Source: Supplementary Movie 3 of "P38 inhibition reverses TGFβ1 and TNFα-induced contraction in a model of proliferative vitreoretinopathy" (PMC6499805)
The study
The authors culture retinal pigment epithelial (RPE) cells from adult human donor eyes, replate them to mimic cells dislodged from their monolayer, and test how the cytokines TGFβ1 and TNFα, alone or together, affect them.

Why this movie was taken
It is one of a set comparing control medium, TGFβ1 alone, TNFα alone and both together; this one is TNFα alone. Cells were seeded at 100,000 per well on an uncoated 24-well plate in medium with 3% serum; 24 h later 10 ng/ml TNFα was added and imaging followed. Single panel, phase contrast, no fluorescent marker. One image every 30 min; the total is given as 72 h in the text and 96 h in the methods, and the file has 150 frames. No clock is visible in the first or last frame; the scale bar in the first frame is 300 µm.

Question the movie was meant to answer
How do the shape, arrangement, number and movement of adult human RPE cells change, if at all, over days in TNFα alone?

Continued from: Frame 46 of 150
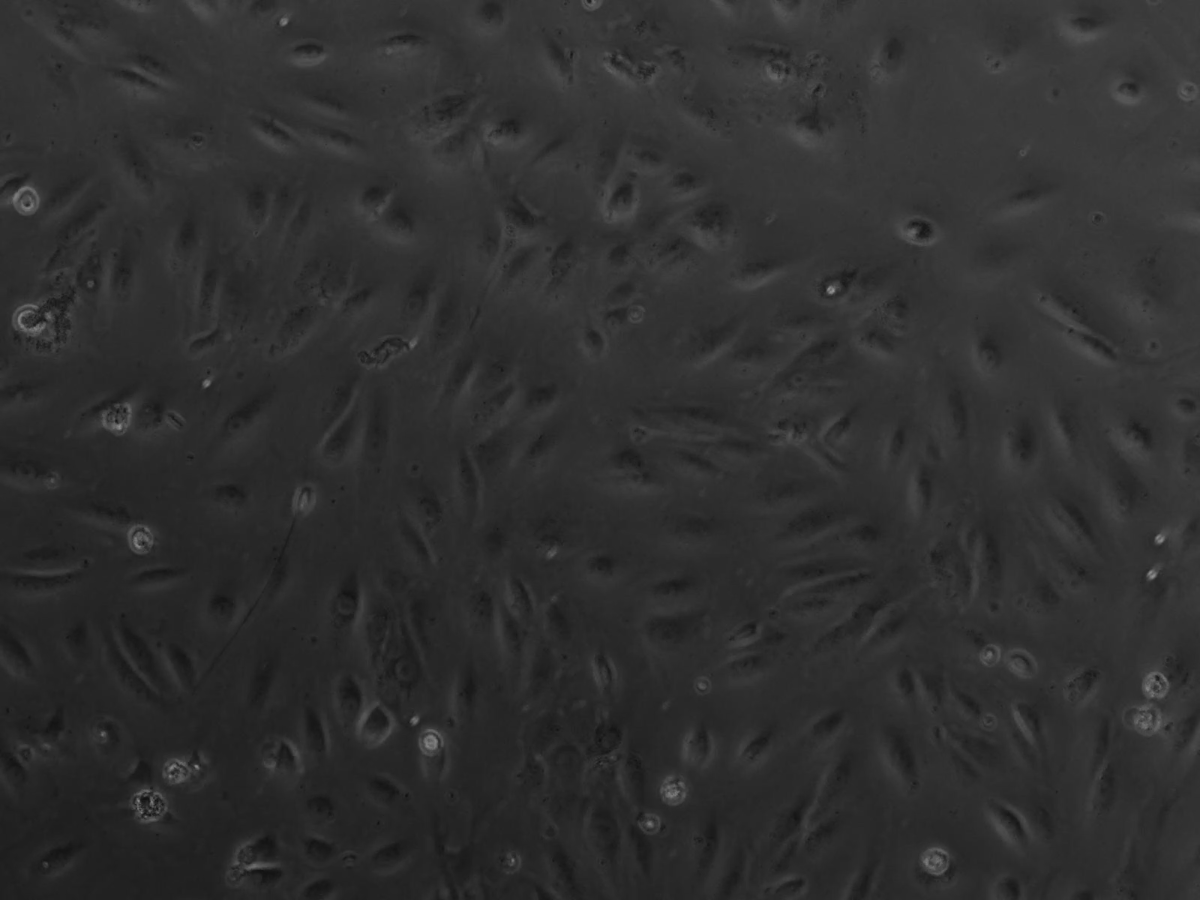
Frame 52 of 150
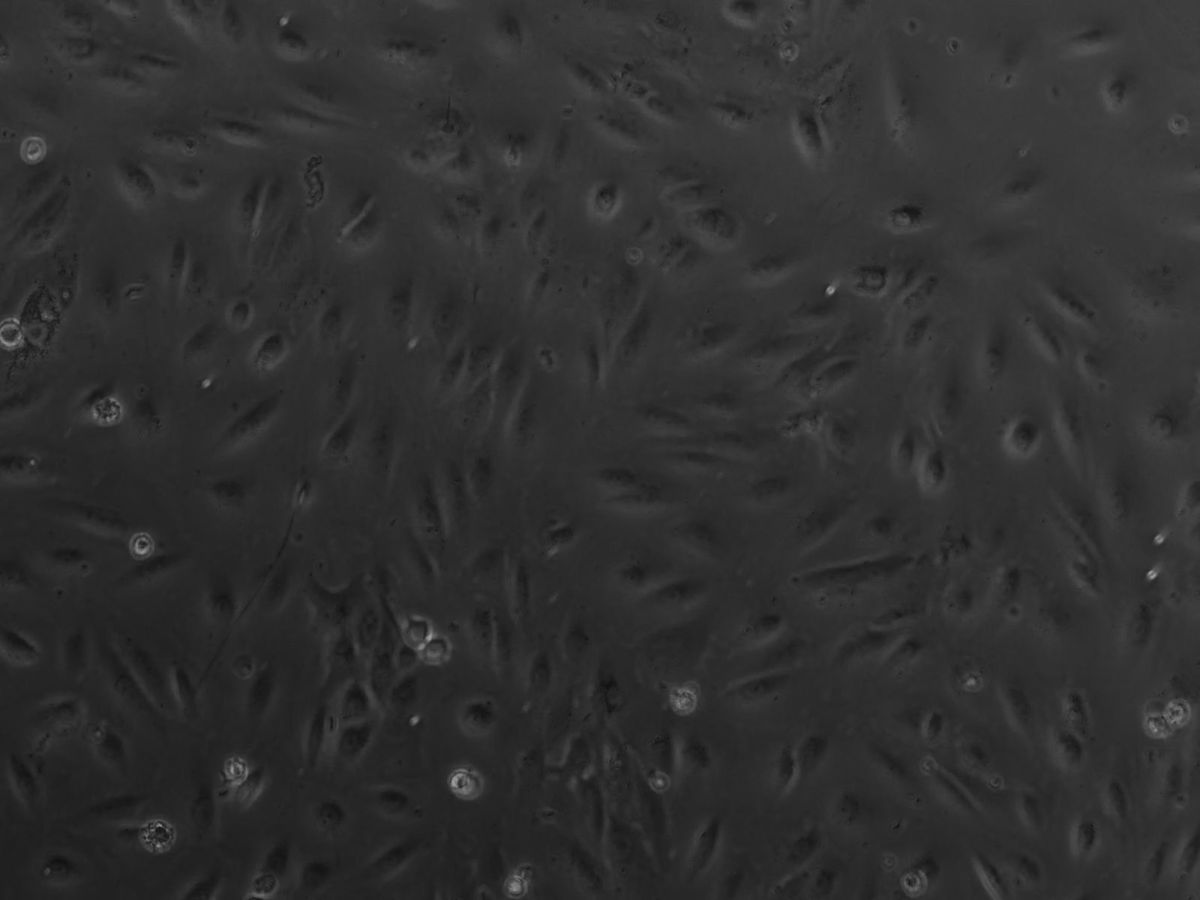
Contraction now involves neighbouring cells together, and division runs alongside it. In the patch left of and below the centre, several cells draw up bright, concave edges over about 1.5 h, probably because actomyosin tension pulls against adhesions shared with the plastic or with neighbours. An angular cell in that patch is then replaced within 30 min by two touching, refractile round cells, as expected of cytokinesis.

In the upper group, the cell that had drawn up splits within 30 min into two bright lobes that flatten 30 min later. Farther left, beside the two daughters of the earlier division, another cell turns angular, then fully round, then becomes two bodies, all within about 1.5 h. These sequences share retraction, rounding and separation, so they are probably divisions.

Not every contraction ends so. Below the centre, an oval cell rounds and brightens over about an hour, then dims as a single cell.

The body on the long strand has lost its refractility without moving much. The left-edge granular mass spreads again, and the worm-like mass keeps travelling toward the top. No sheet forms.

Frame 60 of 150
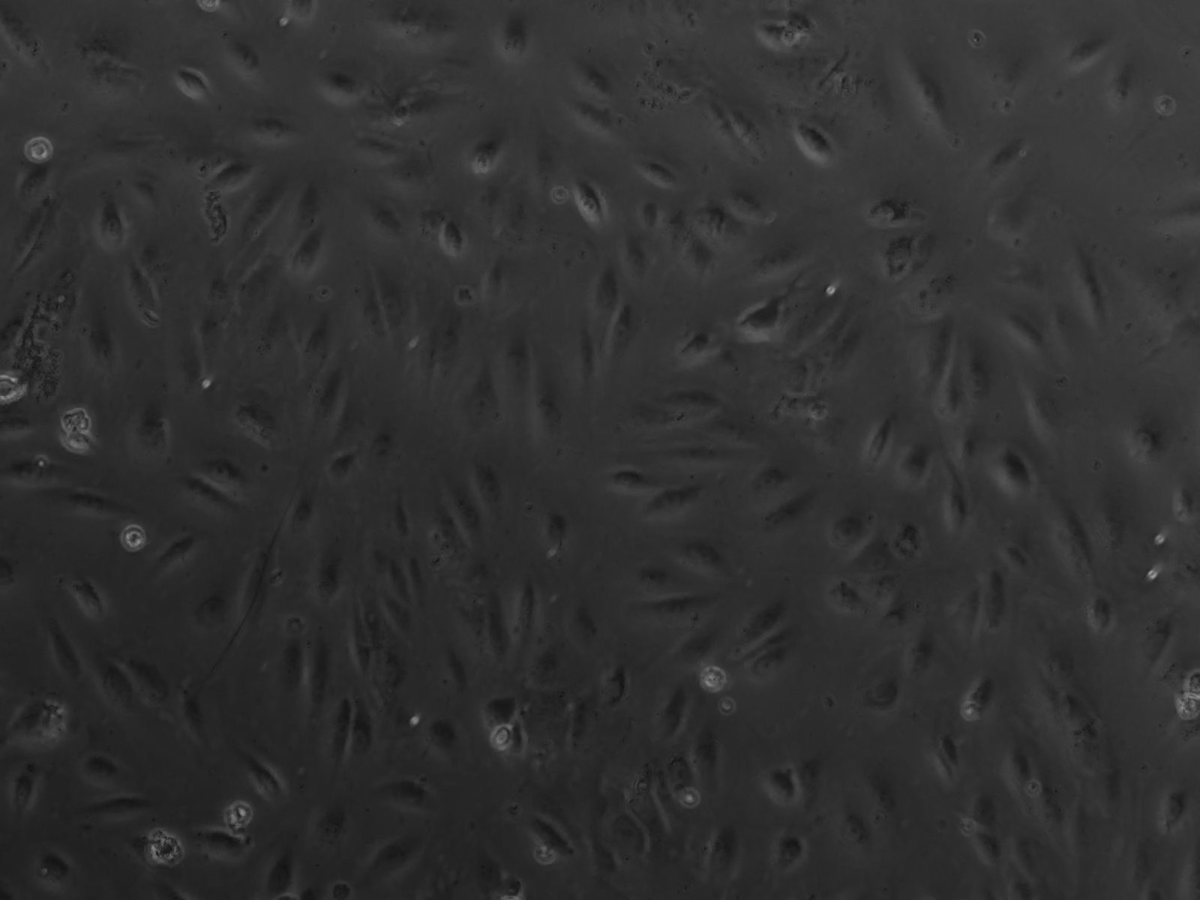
The cells that had contracted together relax within 30 min, and their patch becomes spindles again over about 4 h, which favours a transient rise in actomyosin tension over lasting damage. The touching pair in that patch flattens within 30 min into separate cells, supporting cytokinesis.

Right of centre, a spindle draws into a bright, angular body, becomes two lobes on a strand 30 min later, and is then two smaller cells in line, so it probably divides. A new bright-edged contraction has just appeared in the upper group.

Other rounding does not end in division. Left of centre, an oval refractile cell flattens into a spindle parallel to a neighbour that was already there; the pair is not two daughters. A round cell in the upper group elongates as a single cell.

A spindle now stretches along the persistent strand, probably by contact guidance. The worm-like mass turned back down and away from the centre, as cell-borne cargo might. No sheet forms and the upper-right region remains sparse.

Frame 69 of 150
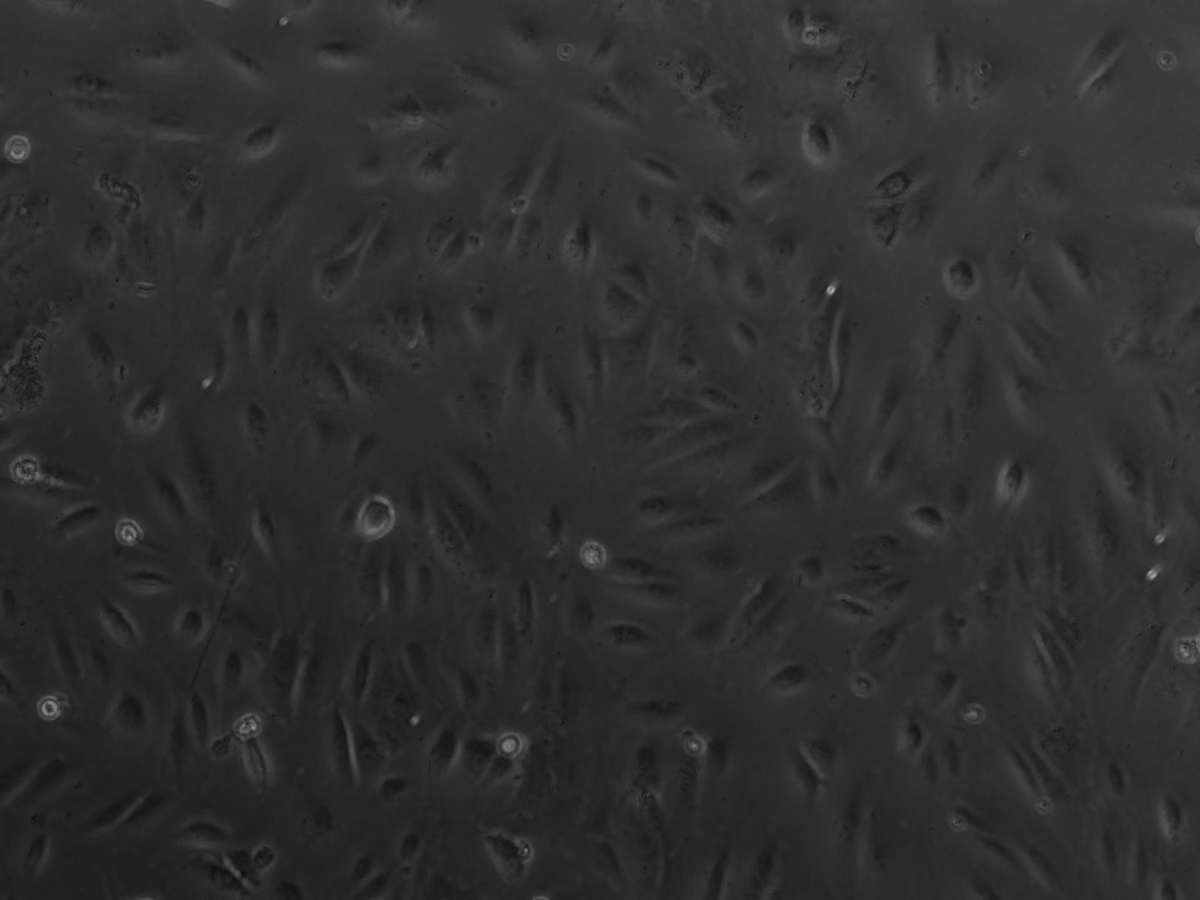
The cells keep dividing and contracting without forming a sheet. Below and right of centre, a cell draws up concave edges, becomes two touching, refractile round cells 30 min later, and then two daughters that stay joined by a narrow bridge for about 30 min before spreading apart. Near the lower edge, another spindle becomes a two-lobed body and then two ovals that stay close together. In the upper group, the earlier contraction gives way to two smaller cells, so division is probable there too.

Left of centre, a flat area gives way within 30 min to a refractile oval, which becomes round over the next hour; mitotic rounding fits, with no daughters yet.

Contraction alone continues. Beside the persistent strand, a cell draws up bright, concave edges and relaxes within 30 min. Right of centre, a narrow cell with wavy margins persists for about 2 h, perhaps stretched between lasting anchors.

One round cell below the centre drifts several cell widths without spreading, suggesting weak attachment or transport by neighbours. Near the lower left edge, a granular body compacts and stays round.

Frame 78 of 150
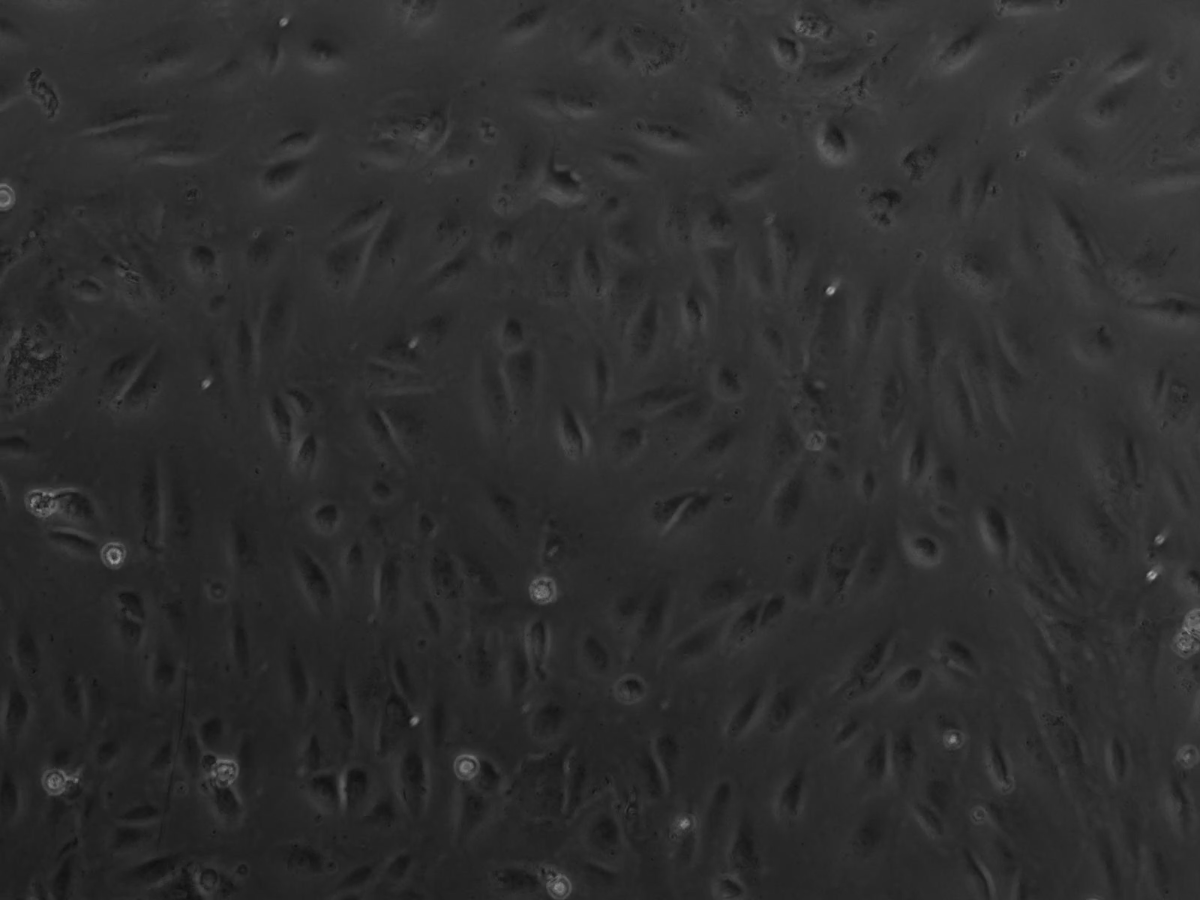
The rounded cell left of centre divides: within 30 min it becomes a tailed refractile body, and 30 min later two bodies lie there separated by a bright seam. They flatten among parallel neighbours, where I lose them.

Elsewhere cells contract and recover. In the lower left, the cell beneath the lobed round cell draws in with bright edges and relaxes within 30 min. Later a broad neighbour retracts onto branching strands, probably retraction fibres, and 30 min afterward only flatter cells remain; a second daughter is not clear. Another cell above the centre is now concave-edged, which could precede division or recovery. The wavy cell right of centre has relaxed, so its anchors were not lasting.

The persistent strand straightens and shifts away from the small round body, so the two are not firmly joined; passing cells probably drag it. Several round cells drift but never spread, so they are probably weakly attached.

On the right, spindles form longer aligned streams, likely by mutual contact guidance. No epithelial sheet returns.

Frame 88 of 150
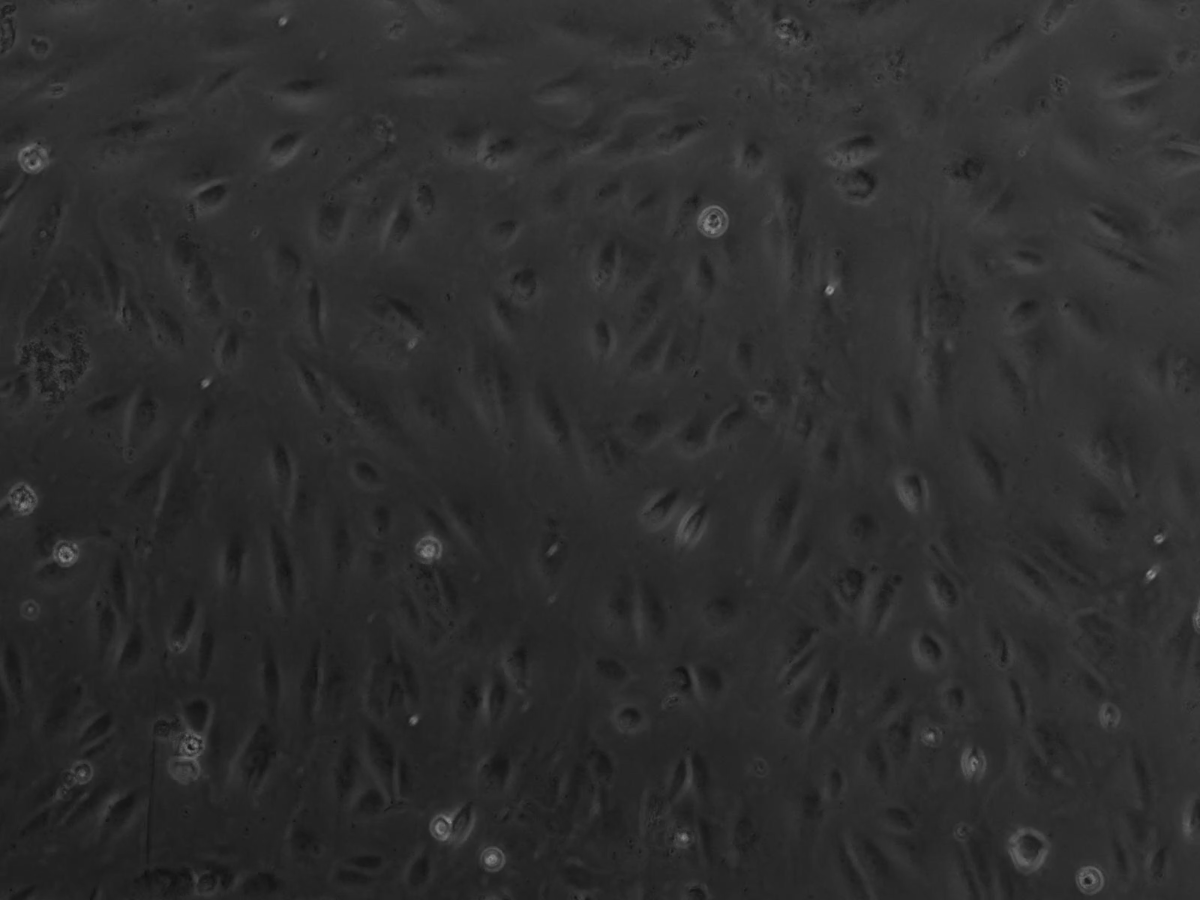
The cells stream locally over these 5 h, and division continues while no sheet is rebuilt. In the lower right, a spindle draws up, shows two refractile lobes 30 min later and is then two cells that move apart along the stream axis. Above the centre, the concave-edged cell is followed by two smaller cells within an hour, a probable division.

In the lower left, several unspread round cells and the persistent strand shift gradually in the same direction, whereas a granular mass farther up that edge moves the opposite way. Stage drift would not do this, so the round cells are probably carried by migrating spindles beneath them. Two of these converge near the lower edge from separate starting points, imitating a dividing pair without being one.

Above and right of centre, a flat cell becomes round and refractile within 30 min and stays round for about 4 h. That is long for normal mitosis, so lost adhesion, mitotic arrest or death are likelier.

Near the centre, two parallel spindles stay side by side, then brighten together over the last hour or so. A new rounded contraction appears in the lower right.

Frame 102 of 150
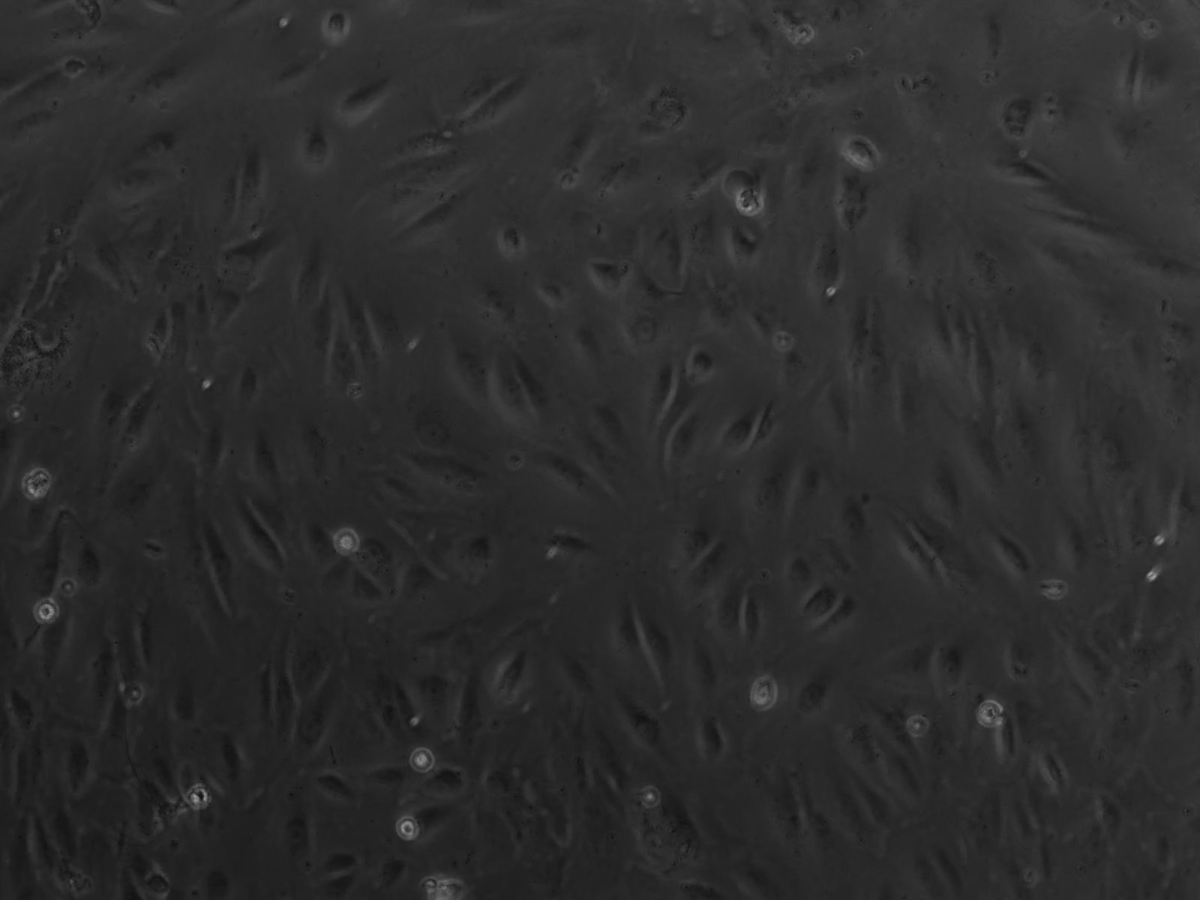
Over these 7 h the spindle streams lengthen and at least two cells divide, while no cobblestone sheet forms. In the upper right, a cell rounds over about 1.5 h, becomes two touching, refractile cells within the next 30 min and spreads again. Just right of centre, an angular cell splits into two bright lobes and then two cells that separate.

The parallel central pair presses together along a bright seam within an hour, then relaxes by 2.5 h without ever becoming one cell, as expected for brief contraction of neighbours. A patch in the upper left contracts together for about 2 h, then re-spreads. Long spindles in the upper right fan out in shared directions, probably through contact guidance.

The round cell above and right of centre, unspread for about 11 h, grows a smooth, pale bleb nearly its own size. Membrane no longer held by the cortex would do this, so death is now the likeliest reading. A cell below and right of centre has rounded recently and is a fresh mitosis candidate.

Unspread round cells move in different directions, which fits passive carriage. The two near the lower edge separate again without spreading.

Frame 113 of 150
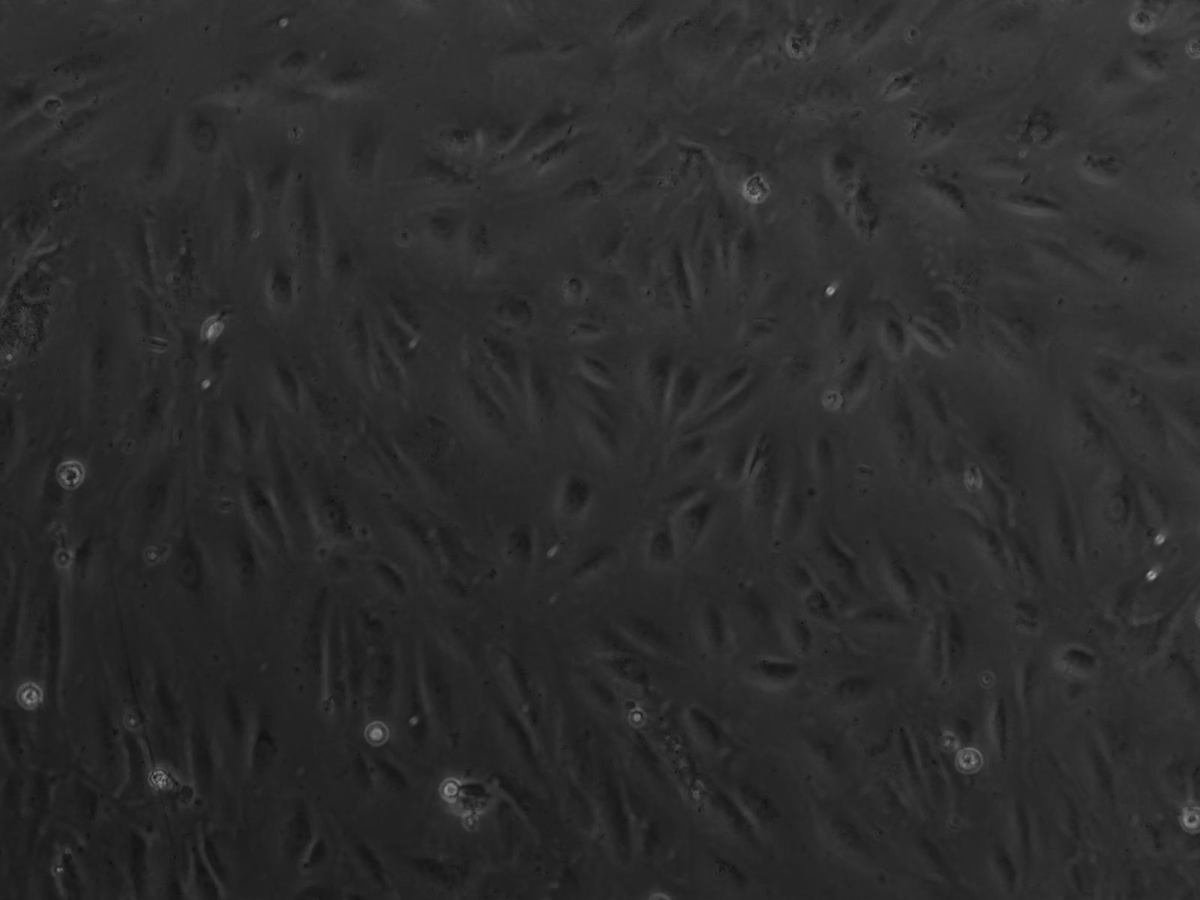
The cells keep streaming over these 5.5 h without regaining a sheet, and rounding again has more than one outcome. The mitosis candidate below and right of centre becomes angular, then flattens slowly as one oval cell, so I withdraw that reading. Right of centre, by contrast, a spindle draws into a refractile oval, and 30 min later two bodies lie in line, joined by a thin strand; at the edge of the central group, an angular cell gives way within an hour to a compact oval and a spindle. Both are probable divisions.

Of two refractile cells above and right of centre, one loses its roundness over about 4 h. Its neighbour stays round with its bleb paler and larger, which strengthens the case for death.

Left of centre, a round cell loses its refractility within an hour, leaving an irregular lump against a broad cell. It may have spread or died; engulfment is possible because RPE cells are phagocytes, but uptake is not visible.

Near the lower edge, cells contract beside one round cell, and a ragged cluster now adjoins it. Central spindles form a fan, probably by contact guidance.

